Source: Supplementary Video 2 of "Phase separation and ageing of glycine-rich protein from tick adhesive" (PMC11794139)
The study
Hard ticks secrete a protein-rich saliva that hardens into a cement cone anchoring them to the host. The authors chemically synthesised one glycine-rich saliva protein of Ixodes scapularis without its signal peptide (tick-GRP77, 77 amino acids) and study its physical behaviour in vitro, partly by letting small drops of solution evaporate on glass. No cells are present.

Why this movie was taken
It is part of the basic description of the protein-rich bodies, called condensates in the paper, seen in an evaporating drop. A 2-µl drop of 32 µM tick-GRP77 in PBS dries on glass coated with polyvinyl alcohol (PVA), which limits wetting of the surface. Green is tick-GRP77 labelled with Oregon Green 488, added at 5 mol%, so brightness reports where the protein is. Single panel, fluorescence microscopy, ×40 oil objective; one frame every 0.25 s, with the printed clock running from 0 to 12.50 s. Scale bar 5 µm.

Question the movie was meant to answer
How do the position, shape, size and number of these bodies behave over several seconds, and what might that say about their material state?

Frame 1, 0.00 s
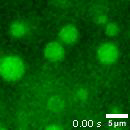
Tick-GRP77 has already separated into two coexisting phases, protein-rich condensates within a more dilute protein solution. The Oregon Green-labelled protein is concentrated in about ten separate bodies, roughly 2 to 5.5 µm across, while the surrounding solution keeps a weaker signal that probably combines dissolved protein with out-of-focus condensates.

In the tick, glycine-rich proteins are secreted in saliva that later sets into the cement cone. Here one of them is alone in PBS, with no cells, enzymes or other saliva proteins. As water evaporates, protein and salt both become more concentrated, which probably favours protein–protein attraction over solvation and drives demixing.

The larger bodies have near-circular outlines and fairly even label, as expected if interfacial tension rounds a fluid, though a gel or solid formed as a sphere could look the same. Dimmer, blurrier ones probably lie above or below the focal plane, so brightness cannot be read simply as protein density.

The test is what happens on contact. Liquid droplets should merge and relax to a single sphere, whereas rigid particles should stick and keep their shapes. Two condensates of about 4 µm now lie almost touching, still with separate outlines, and PVA should limit their spreading on the glass.

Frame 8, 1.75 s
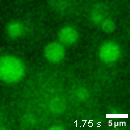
The tick-GRP77 condensates are suspended and mobile rather than pinned to the PVA-coated glass, but none has merged. Over 1.75 s the two small ones near the top travel about 1 µm together, while the roughly 4.5 µm body beside them shifts about 0.5 µm in a different direction. Such small, uncoordinated steps are about what thermal motion would give spheres this size in a watery medium. Evaporation-driven flow may add to it, but a single uniform current would carry neighbours the same way.

The topmost small condensate blurs and partly recovers, probably by moving in depth, not by losing protein. The larger bodies keep their size and round outline, so no growth or dissolution is detectable yet.

The near-touching pair has closed only slightly and still shows two outlines. This does not yet argue for rigidity: a thin film of solution may separate them, or they may sit at slightly different heights. Mobility alone also fits solid particles.

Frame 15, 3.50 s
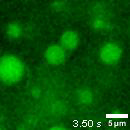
The tick-GRP77 condensates keep moving as separate bodies, and the close pair still has not fused. Both partners move toward the lower part of the field, the upper one about 1 µm and the lower about 0.5 µm, and their centres come only about 0.3 µm closer. Each stays round, with no neck of protein growing between them. A thin film of solution still to drain, or a small height difference, could explain this as well as stiffness could.

Most of the other bodies also shift the same way, by about 0.3–1.5 µm, while the largest barely moves. This revises the earlier note: a weak flow, perhaps driven by evaporation, probably adds to thermal motion.

One of the two small upper condensates fades while its neighbour does not enlarge, so it probably left the focal plane rather than merging. Conversely, a lower one sharpens and a small new one appears by 3.00 s, more likely rising or sinking into focus than nucleating, though nucleation cannot be excluded. Visible number is therefore not a true count.

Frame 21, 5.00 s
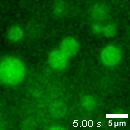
The close pair of tick-GRP77 condensates has probably begun to coalesce, the first sign here of fluid rather than rigid bodies. Up to about 4.50 s they drift together as two round spheres, the apparent gap between their surfaces shrinking to about 0.3–0.4 µm, near the limit of what blur allows. By 4.75 s they touch, and at 5.00 s a protein-filled neck nearly 3 µm wide joins them. Their centres barely approach from 4.00 to 4.50 s, then close from about 4.5 to 4 µm in the next 0.5 s.

This brief pause followed by a fast join suggests that a last thin film of solution drained and broke, after which interfacial tension pulls protein into the highly curved neck. The junction is about as bright as the bodies, but this does not exclude overlap at different heights: at this slight overlap two dim rims would add up to much the same level. Sticky solids could also make a dumbbell, so waist filling and rounding up are the decisive steps.

The faded small upper condensate reappears beside its neighbour, supporting movement in depth rather than loss. The shared drift continues.

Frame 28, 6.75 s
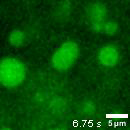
The joined tick-GRP77 condensates are flowing into one body, which makes fluid behaviour much more likely than simple sticking. Their protein-filled neck widens progressively from about 3 to 4 µm, and by 6.75 s the dumbbell has become a short rod with only a faint waist. Its length falls from about 8.2 to 7.2 µm. Tilting of a rigid dumbbell could shorten its projection but would not readily fill the waist.

Interfacial tension probably drives this by moving protein into the concave neck and reducing surface area, while viscosity resists it. The neck fills before the ends draw in much, and the process takes seconds over a few micrometres, which suggests a viscous fluid, a low interfacial tension or both; shape alone cannot separate them. The body is still elongated, so arrest by a gel-like component remains possible. If relaxation is complete, two spheres of about 4.0 and 4.3 µm should give one about 5.2 µm across.

The two small upper condensates stay side by side without visibly merging, while a larger, blurred body above the left one grows clearer, probably by moving toward focus.

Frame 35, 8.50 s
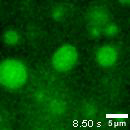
The joined tick-GRP77 body keeps relaxing toward a sphere, so its protein still flows and has not set as a dumbbell. The waist is gone by about 7.50 s, and the rod becomes a smooth oval, shortening from about 7.2 to 6.2–6.3 µm while broadening slightly, from about 4.6 to 4.8 µm. That is about what a constant volume requires. A rigid rod tilting in depth would shorten without broadening, so that explanation weakens.

With the neck filled, the remaining curvature difference between the ends and flanks probably drives protein inward. The excess elongation falls by about half in 1.75 s, suggesting a relaxation time of roughly 2.5 s at this size. This reflects the ratio of viscosity to interfacial tension, not either alone. The body is not yet round, so a late elastic arrest is still possible.

The two small upper condensates separate slightly, from about 3 to 3.8 µm between centres. The left one looks joined to the larger, blurred body above it up to about 7.25 s, yet reads as separate again by 7.75 s, so neither closeness nor apparent contact in projection commits condensates to fusion. Neighbours now move in different directions, so the shared drift has weakened.

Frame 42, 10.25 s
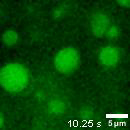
The fused tick-GRP77 body has almost become a sphere, so interfacial tension has been able to move its protein without visible elastic arrest. It goes from about 6.2 by 4.8 µm to roughly 5.7 by 5.0 µm, and the remaining elongation fades at a pace consistent with a relaxation time of 2–2.5 s. This nearly completes the main test of contact, neck filling and rounding, and strongly supports a viscous liquid on this timescale, though slow elasticity or later hardening is not excluded. Its size, equivalent to a sphere of about 5.2 µm, matches the sum of partners of about 4.0 and 4.3 µm.

A second fusion is possible but unproven. The small left condensate of the upper group has stayed about 3.3 µm, centre to centre, from the larger, blurred body above it for several seconds. At 9.75–10.00 s this falls to about 2.9 µm, and at 10.25 s the two share one oval outline. The same two bodies looked joined earlier and then parted, and both are out of focus, so overlap in depth remains an equally good reading. A lasting single, round outline would favour fusion.

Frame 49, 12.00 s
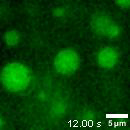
The fused tick-GRP77 body has practically finished relaxing into a sphere, at about 5.6 by 5.1 µm. Its long axis exceeds its short one by about 10%, against about 5% for a lone round neighbour, so a slight elongation along the old fusion axis may remain; it is no more than the slow end of the same relaxation would leave, and gives no sign of elastic arrest. Its volume still equals that of the two partners, so little material was gained or lost. Enough contacts between the protein chains therefore probably break and re-form within seconds to let the whole body flow. In the tick, hardening into cement would then need a later change in the protein or its surroundings, which this movie does not test.

The second suspected fusion gains some support, as the blurred oval becomes rounder from about 10.75 s and the small left condensate does not reappear. But the body remains out of focus, which also smooths its outline, and a small condensate lying over it or leaving focus would look much the same. Its other small neighbour now overlaps its edge yet stays distinct and sharper, with centres still about 3.2 µm apart, which suggests different heights rather than confirmed coalescence.

The largest condensate keeps its diameter of a little over 6 µm, so growth from solution is undetectable over this interval.

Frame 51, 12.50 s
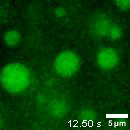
The fused tick-GRP77 body holds its near-spherical shape while moving about 0.4 µm, with no return of elongation and no change in size beyond measurement error. It is at, or within a few per cent of, its minimal-surface shape and still moves freely, so PVA-coated glass is not visibly flattening or pinning it.

The blurred upper condensate and its small neighbour shift the same way by about 0.5 µm, but their outlines become easier to separate. Their centres stay just over 3 µm apart, which weakens any case for fusion between them and favours overlap at different heights. The blurred body stays out of focus, so its own suspected earlier fusion stays unproven. A lower condensate becomes clearer, probably by entering focus.

The movie therefore ends with one well-resolved coalescence, strong evidence for a viscous liquid on a scale of seconds. One event cannot give viscosity or interfacial tension separately, and 12.5 s is probably too short to reveal slow hardening as the drop dries.

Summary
Tick-GRP77 in the evaporating drop separates into protein-rich condensates within a dilute solution, and these behave as suspended viscous droplets. Water loss probably concentrates protein and salt and favours demixing; in the authors' drop on plain glass, label piles up at the drop edge before condensates appear. Here the bodies already exist at 0 s, so their formation is not seen.

From 0 to 4.50 s the condensates wander by thermal motion plus a weak shared drift, and one close pair drifts nearer as two round bodies. They touch by 4.75 s, and by 5.00 s a protein neck nearly 3 µm wide joins them, probably after a last separating film ruptured. Interfacial tension then drives protein into the neck while viscosity slows it. The body is a short rod at 6.75 s, a smooth oval at 8.50 s, nearly round at 10.25 s, and close to a sphere, equivalent to about 5.2 µm, at 12.00–12.50 s. Elongation decays in 2–2.5 s. A second fusion in the upper group remains unproven because those bodies are out of focus and looked joined once before, only to part.

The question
The movie answers partly, but well for short-term material state. Positions change by thermal motion and drift, and bodies also move in depth. The resolved pair becomes one, so number falls by one there; the total is uncertain because bodies enter and leave focus and the field. Shape relaxes from dumbbell to near-sphere (4.75–12.00 s), and the final volume matches the sum of partners of about 4.0 and 4.3 µm. Sticky rigid particles would not round up this way, so tick-GRP77 condensates behave as viscous liquids over seconds. One event shows neither how general this is nor whether they harden later. Most other in-focus bodies simply stay round. Flow over seconds does not rule out slower elasticity: in the authors' half-hour-old condensates, made with phosphate, a bleached spot recovers only about half its signal in minutes, and a review describes tick-GRP77 also forming viscoelastic solid structures (PMC11772090).

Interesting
1. The pair takes over 4 s to fuse, but most of that is approach: the apparent gap shrinks from about 1 to 0.3–0.4 µm by 4.00 s, then holds for about 0.5 s before contact. Any delay by film drainage or surface charge is therefore probably under a second, unless a height difference hides the true gap (moderate confidence). Confocal stacks, with salt or pH varied, would test this.

2. Relaxation in 2–2.5 s, at a final radius near 2.6 µm, suggests a viscosity-to-tension ratio of roughly 0.6–1 s/µm if the body is purely viscous. Only the order of magnitude is safe, since in four other condensates fusion times departed from the viscous prediction by up to about threefold (PMC8514506). In those, time was proportional to radius; many fusions here across sizes, repeated as the drop dries, would test this and ageing. Tracked bodies also diffuse only about a quarter as fast as expected in open water, so nearby glass or a thicker solution probably slows them.

3. The largest condensate appears to widen gradually, from about 5.5 µm at 0 s to about 6.1 µm by 6–7 s, then holds. That would mean about 35–40% more volume. A lone round neighbour keeps its size throughout, so general uptake from solution is unlikely; movement toward focus is likelier than growth or an unseen fusion (low confidence in growth), and the body is slightly cut by the field edge at first. Fast three-dimensional imaging of total volume would decide.

